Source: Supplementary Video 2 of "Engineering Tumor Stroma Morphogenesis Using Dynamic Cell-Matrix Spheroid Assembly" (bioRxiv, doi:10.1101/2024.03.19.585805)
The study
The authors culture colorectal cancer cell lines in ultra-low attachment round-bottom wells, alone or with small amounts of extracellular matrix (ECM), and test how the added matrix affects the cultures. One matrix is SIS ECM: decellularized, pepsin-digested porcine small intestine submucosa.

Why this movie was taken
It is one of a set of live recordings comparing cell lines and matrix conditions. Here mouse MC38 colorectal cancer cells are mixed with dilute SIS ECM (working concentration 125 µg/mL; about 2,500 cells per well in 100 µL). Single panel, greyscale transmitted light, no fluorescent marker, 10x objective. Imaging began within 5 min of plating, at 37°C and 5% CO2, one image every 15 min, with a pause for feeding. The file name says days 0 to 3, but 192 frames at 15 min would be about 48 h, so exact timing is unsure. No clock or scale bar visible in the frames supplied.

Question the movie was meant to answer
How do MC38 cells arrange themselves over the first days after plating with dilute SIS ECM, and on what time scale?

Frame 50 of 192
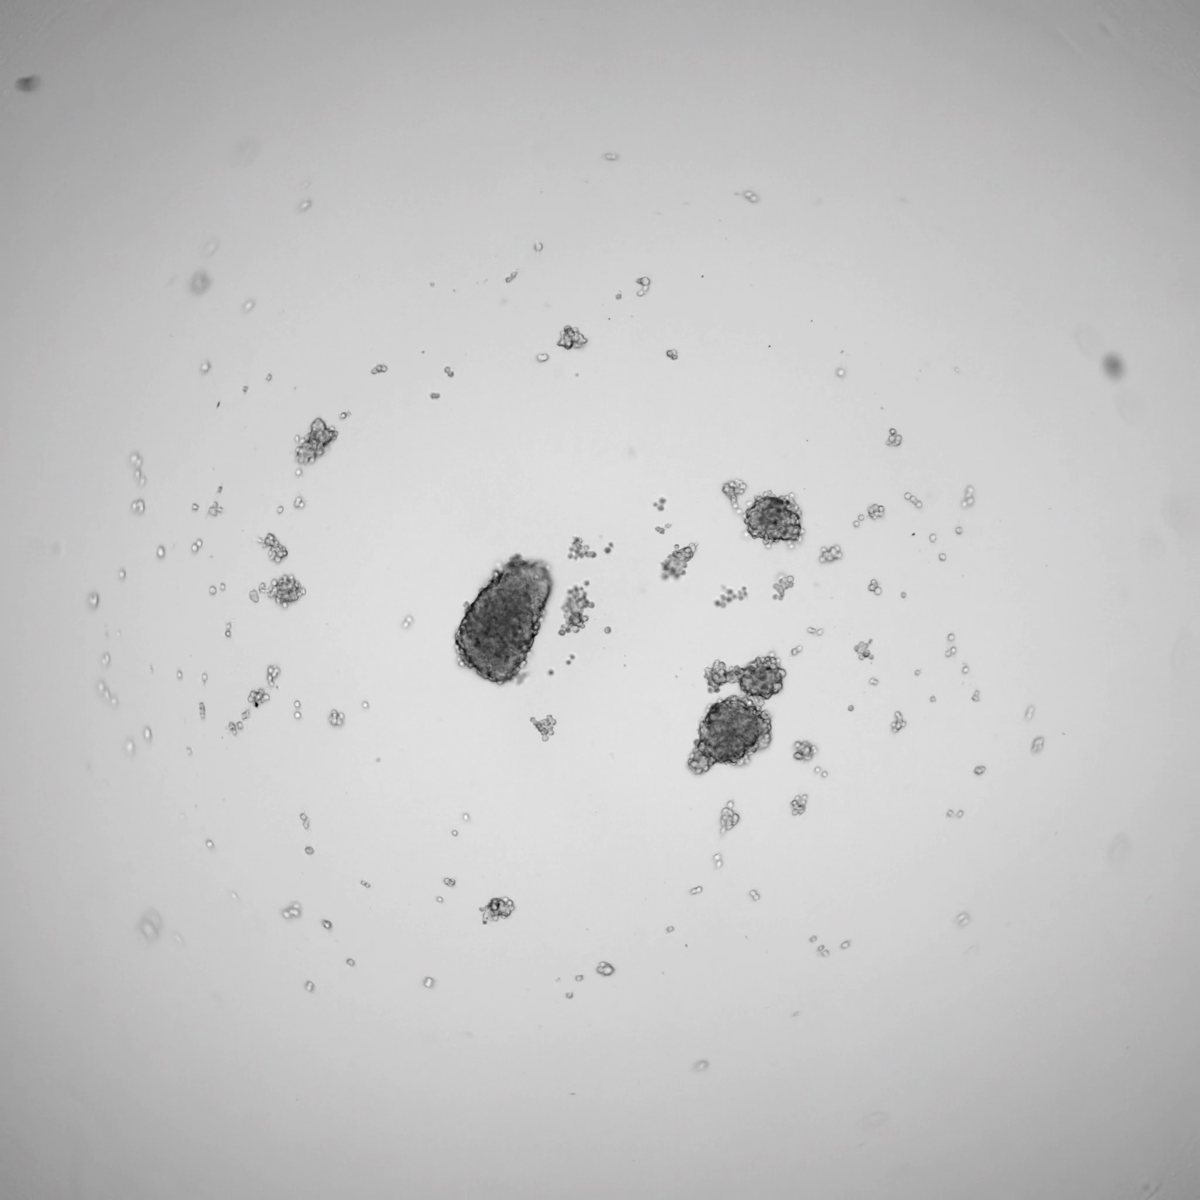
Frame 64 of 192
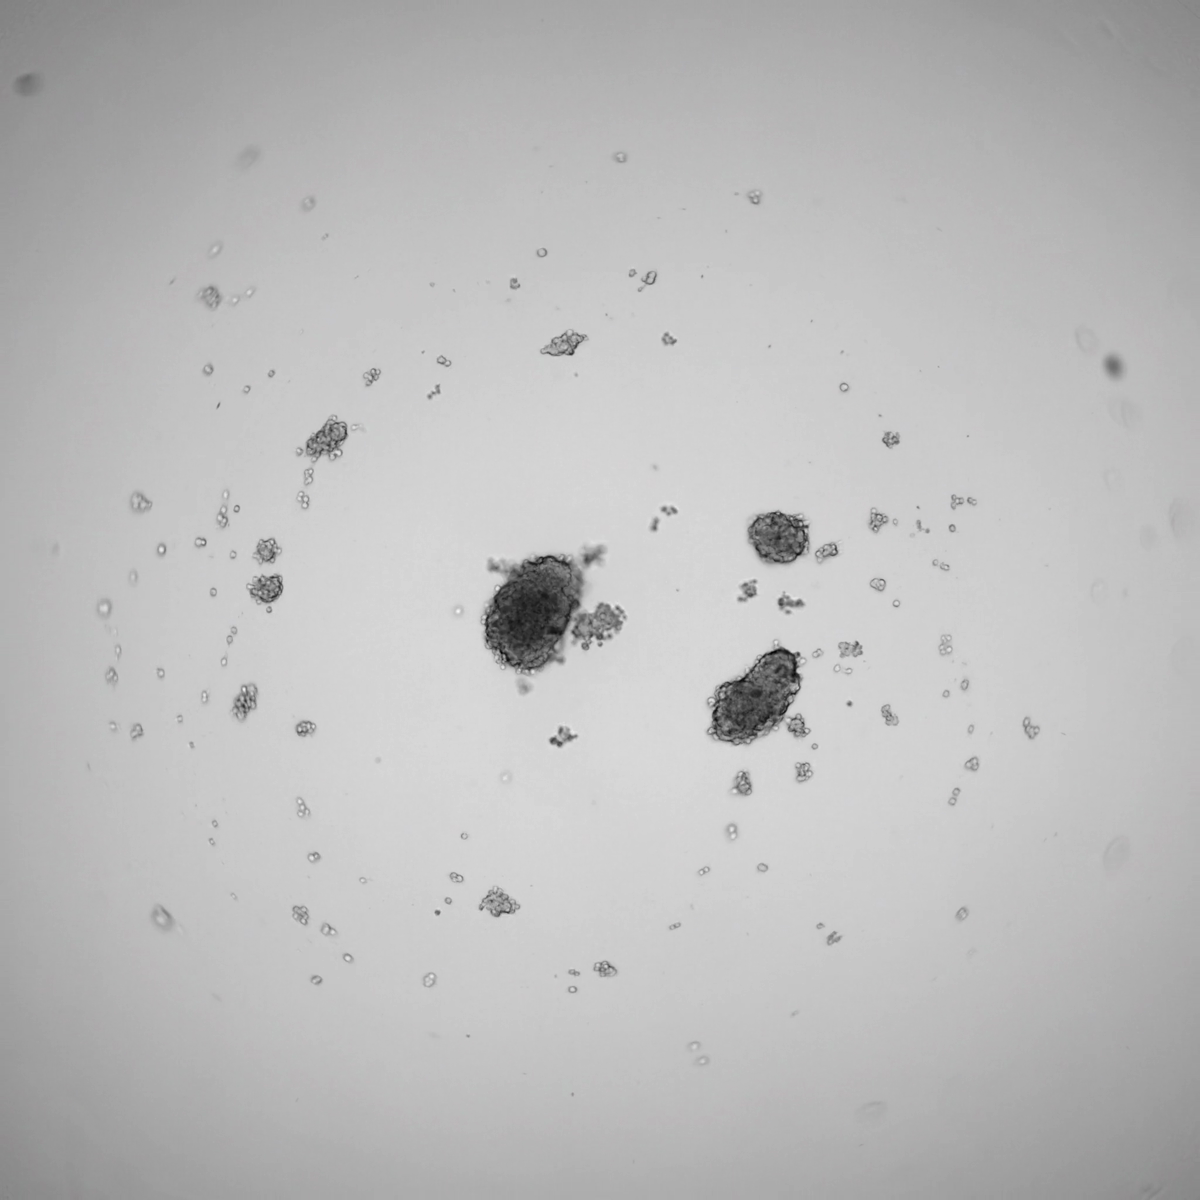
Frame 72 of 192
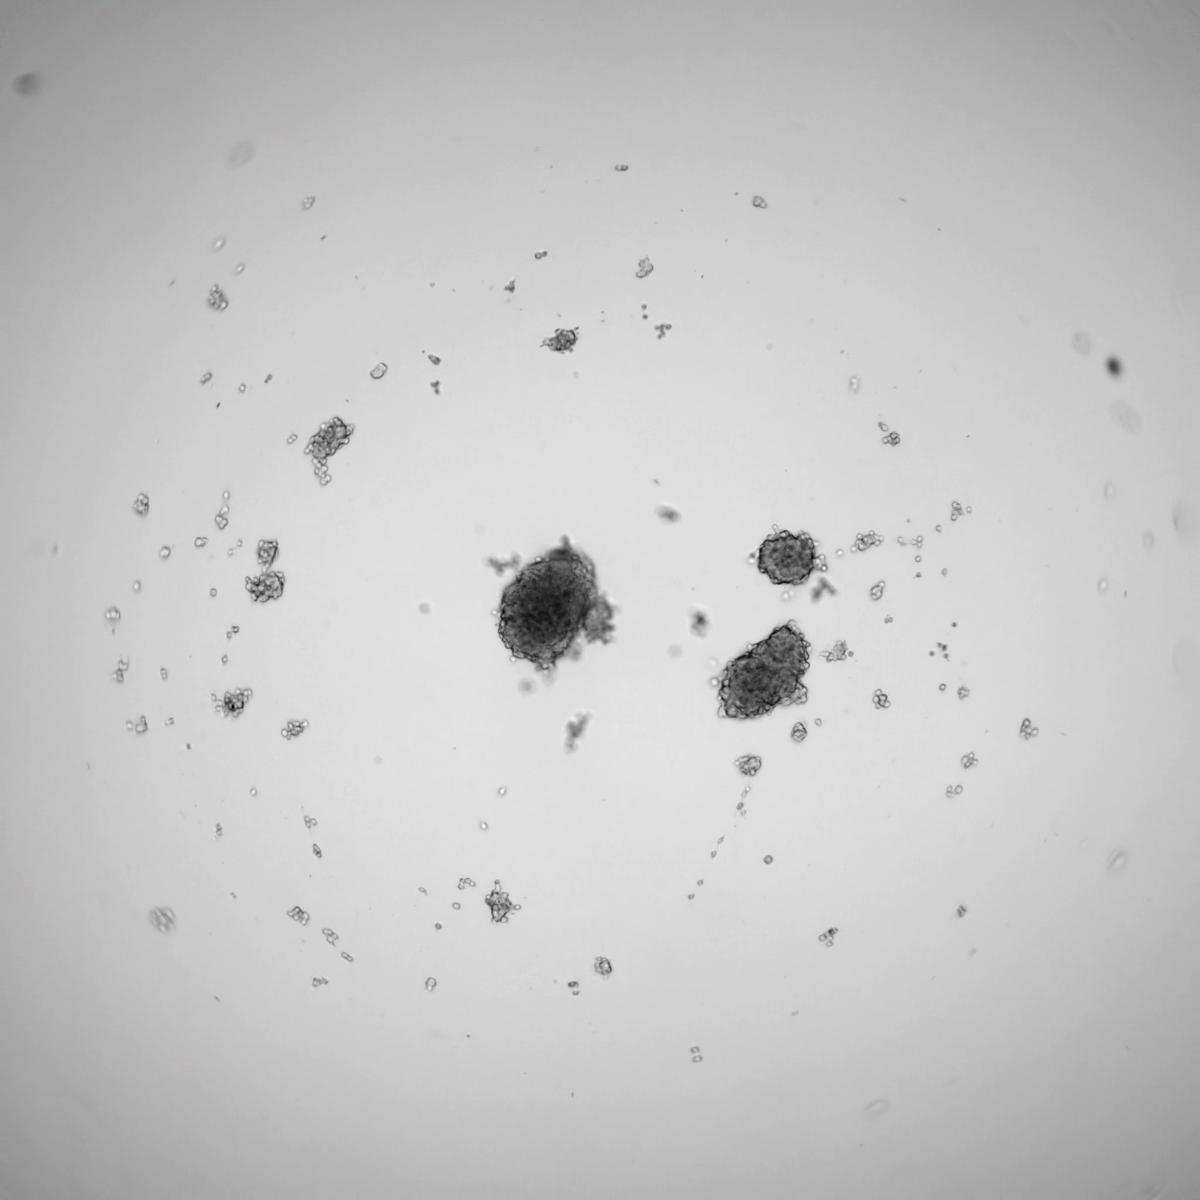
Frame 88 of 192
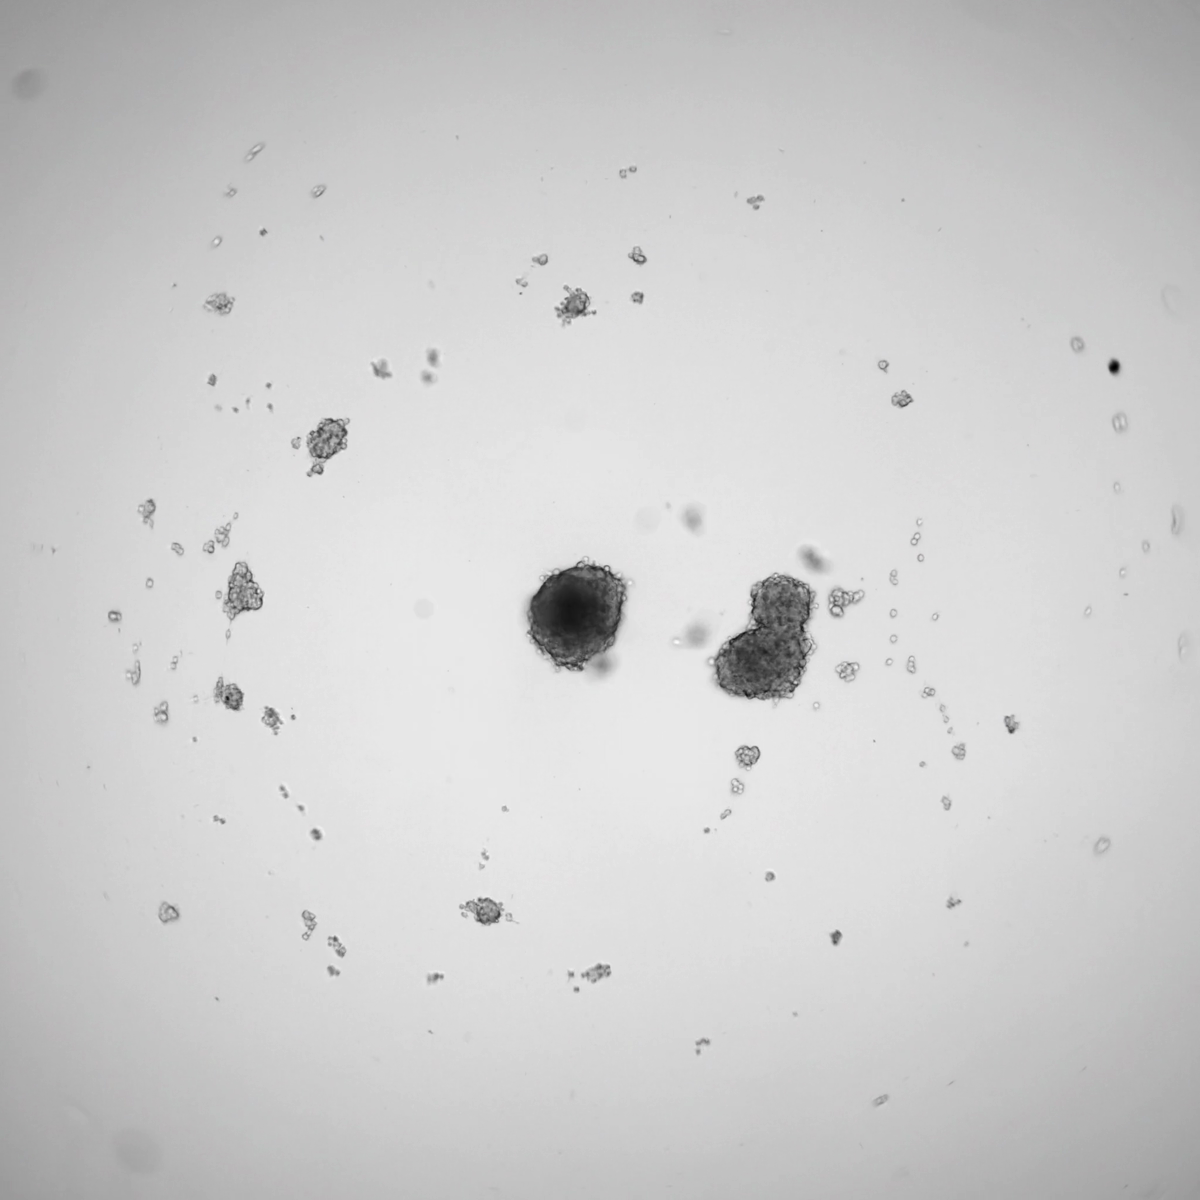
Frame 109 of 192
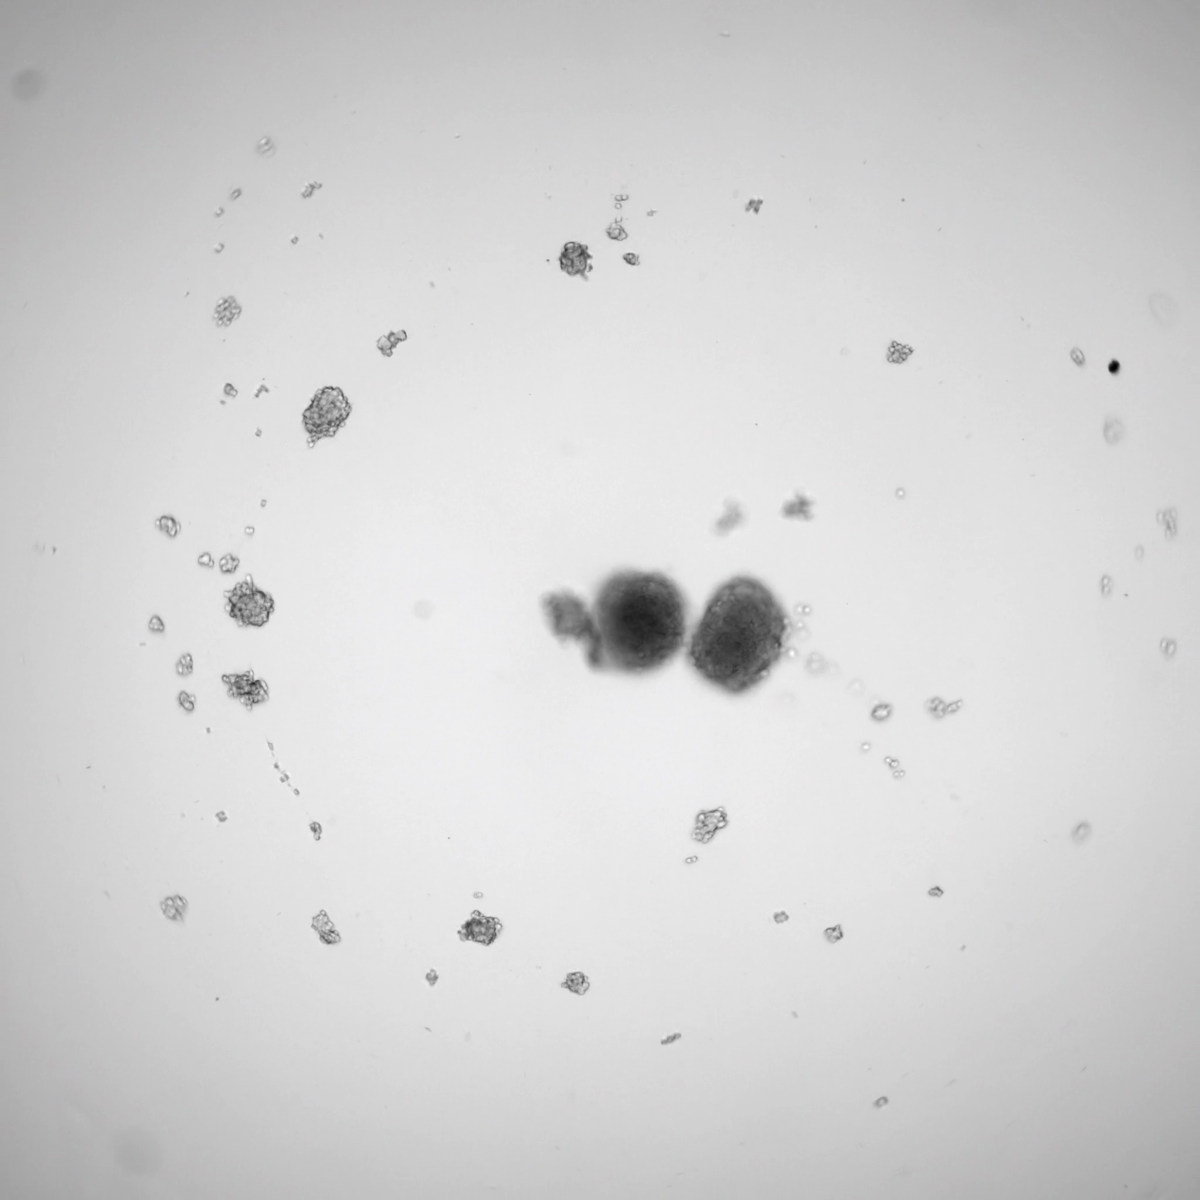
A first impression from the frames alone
The grainy clump stays near the settling point while the large sphere passes across it and leaves it behind. Seen: from about frame 61 the grainy material stays close to where the raft was centred. It lies on the sphere's leading flank at frames 64-77, is largely hidden around 82-99, and appears on the trailing flank at 104-110, while the sphere moves by about its own diameter. From 115 to 192 the clump moves only a small fraction of the main body's length. Inference: my notes treated it as a captured fringe that later followed the sphere. A simpler reading is that it rested near the gravity minimum, the sphere slid or rolled over or past it, and the stalk at 109-110 was the last stretched contact. Its non-integration survives direct, prolonged contact, and the main body did most of the moving.

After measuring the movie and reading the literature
Tumour sphere moves across loose central cell clump
In one recording, a mouse tumour-cell sphere growing with a little matrix travels more than its own width across a loose clump of cells that stays near the middle of the well; sister recordings suggest, but do not prove for this one, that the sphere is held above the floor.

What could not be tested comes first. The movie has one focal plane and no matrix label, so whether the sphere passed above or below the clump is not measured. There is one passage event, in one of six movies examined.

When tumour cells are given a little intestinal matrix they gather into several masses before joining. Here a compact MC38 sphere travels right and fuses with a second mass. A loose, grainy clump of cells lies in its way.

The first reader proposed that the sphere went past the clump and left it behind. That is largely right. The sphere moved 124 px, about 1.2 diameters, between frames 45 and 106, while a wall particle stayed within about a pixel. The clump lay near x=580-608 on the leading side at frames 59-76. A dark patch crossed the sphere from right to left around 78-92. The clump then stayed at (593,618), SD 7 and 6 px, from 116 to 186. It swung about 50 px left during the pass, and the darkest zone is a poor tracker outside the crossing. Continuity while hidden is inferred.

The mechanism is less certain. The clump shakes by 4-5 px between frames and the body by less than 0.5 px, so one seems loose and the other held, although size may contribute. The two go in and out of focus separately. In the CT26 movie with this matrix, a similar clump collects at the same place and stays while the spheroids sit away from it. When focus jumps late, clump and settled dust are sharp together and the spheroids are blurred. HT-29 with this matrix shows sharp dust beneath blurred clusters. So spheroids and floor material are separated in height in two of three movies with this matrix, one well each; for MC38 this is inference. MC38 alone or with Matrigel shows no such clump.

I favour a matrix layer carrying the spheroids above the floor, at about 60%. Evidence against: outer aggregates move outward, from a mean radius of 330 to 458 px, which simple inward pulling does not explain; late MC38 focus also fits a plane rising up the bowl; and curvature raises off-centre spheroids. A sphere sliding on the floor, or under a floating clump, remains possible.

The paper proposes a mesh linking clusters and motion towards the centre. I opened Fig. 3 but not Fig. 2. The nearest opened paper reports long-range matrix pulling and names spheroid height as a variable. What is left as new is modest: one crossing, and a height separation worth a z-stack.

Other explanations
(1) First reader's version: clump on the floor, sphere slides or rolls past on the floor. About 18%. For: trajectories; the plate moves during imaging. Against: the body moves from x about 600 to 735, away from where the clump settles; differing focal levels; steadiness of the body. Not excluded.
(2) Clump floats above the sphere, which passes beneath. About 15%. For: a focal plane rising outward along the bowl explains the MC38 focus sequence alone. Against: in CT26 the equivalent clump is coplanar with settled dust.
(3) Clump carried, or first fringe absorbed and trailing clump made of other cells. About 7%. For: clump swings about 50 px, darkest zone is a poor tracker, neighbouring blurred clumps come close near frames 87-97. Against: visible crossing and same resting position before and after.
(4) Stage drift as the sole cause of lateral motion: excluded up to frame 109 by the fixed particle.

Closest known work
PMC13768457 (opened at passages) is nearest: breast cancer spheroids with matrix in round-bottom low-attachment wells, z-stacks, long-range inward matrix displacement, peripheral aggregates, and spheroid height in the well named as a source of variability. Different: cell line, commercial basement-membrane matrix, centrifuged and pre-formed spheroids. PMC11188064 (same preprint, opened in part): same movies and mesh hypothesis. PMC7192581 (abstract only): spheroids contracting embedded collagen gels. Left as new: a sphere crossing a loose central clump without taking it in (1 event), and spheroids separated in height from floor material with dilute intestinal matrix (2 sister movies).

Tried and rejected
Automated bright/dark-centre polarity of defocused cells, to get the sign of height: did not separate the HT-29 defocus states as expected, so failed its control and was not used. Darkest zone as a clump tracker: works only around frames 78-92, wrong side at 60-76 and 102-108. Left-edge particle as drift reference: fades and is lost. Right-hand particle after frame 110: it moves (1113 to 1051 px). Body edge width, about 5 px at frame 60 to 26-29 px at 186-192: shows defocus, not its direction. Ring-aggregate jitter: x spoiled by fusions and segmentation jumps (2.3, 0.8, 4.5 px), only y (0.3-1.1 px) useful. Searches for lifted cell-matrix layers in such wells gave no direct match.

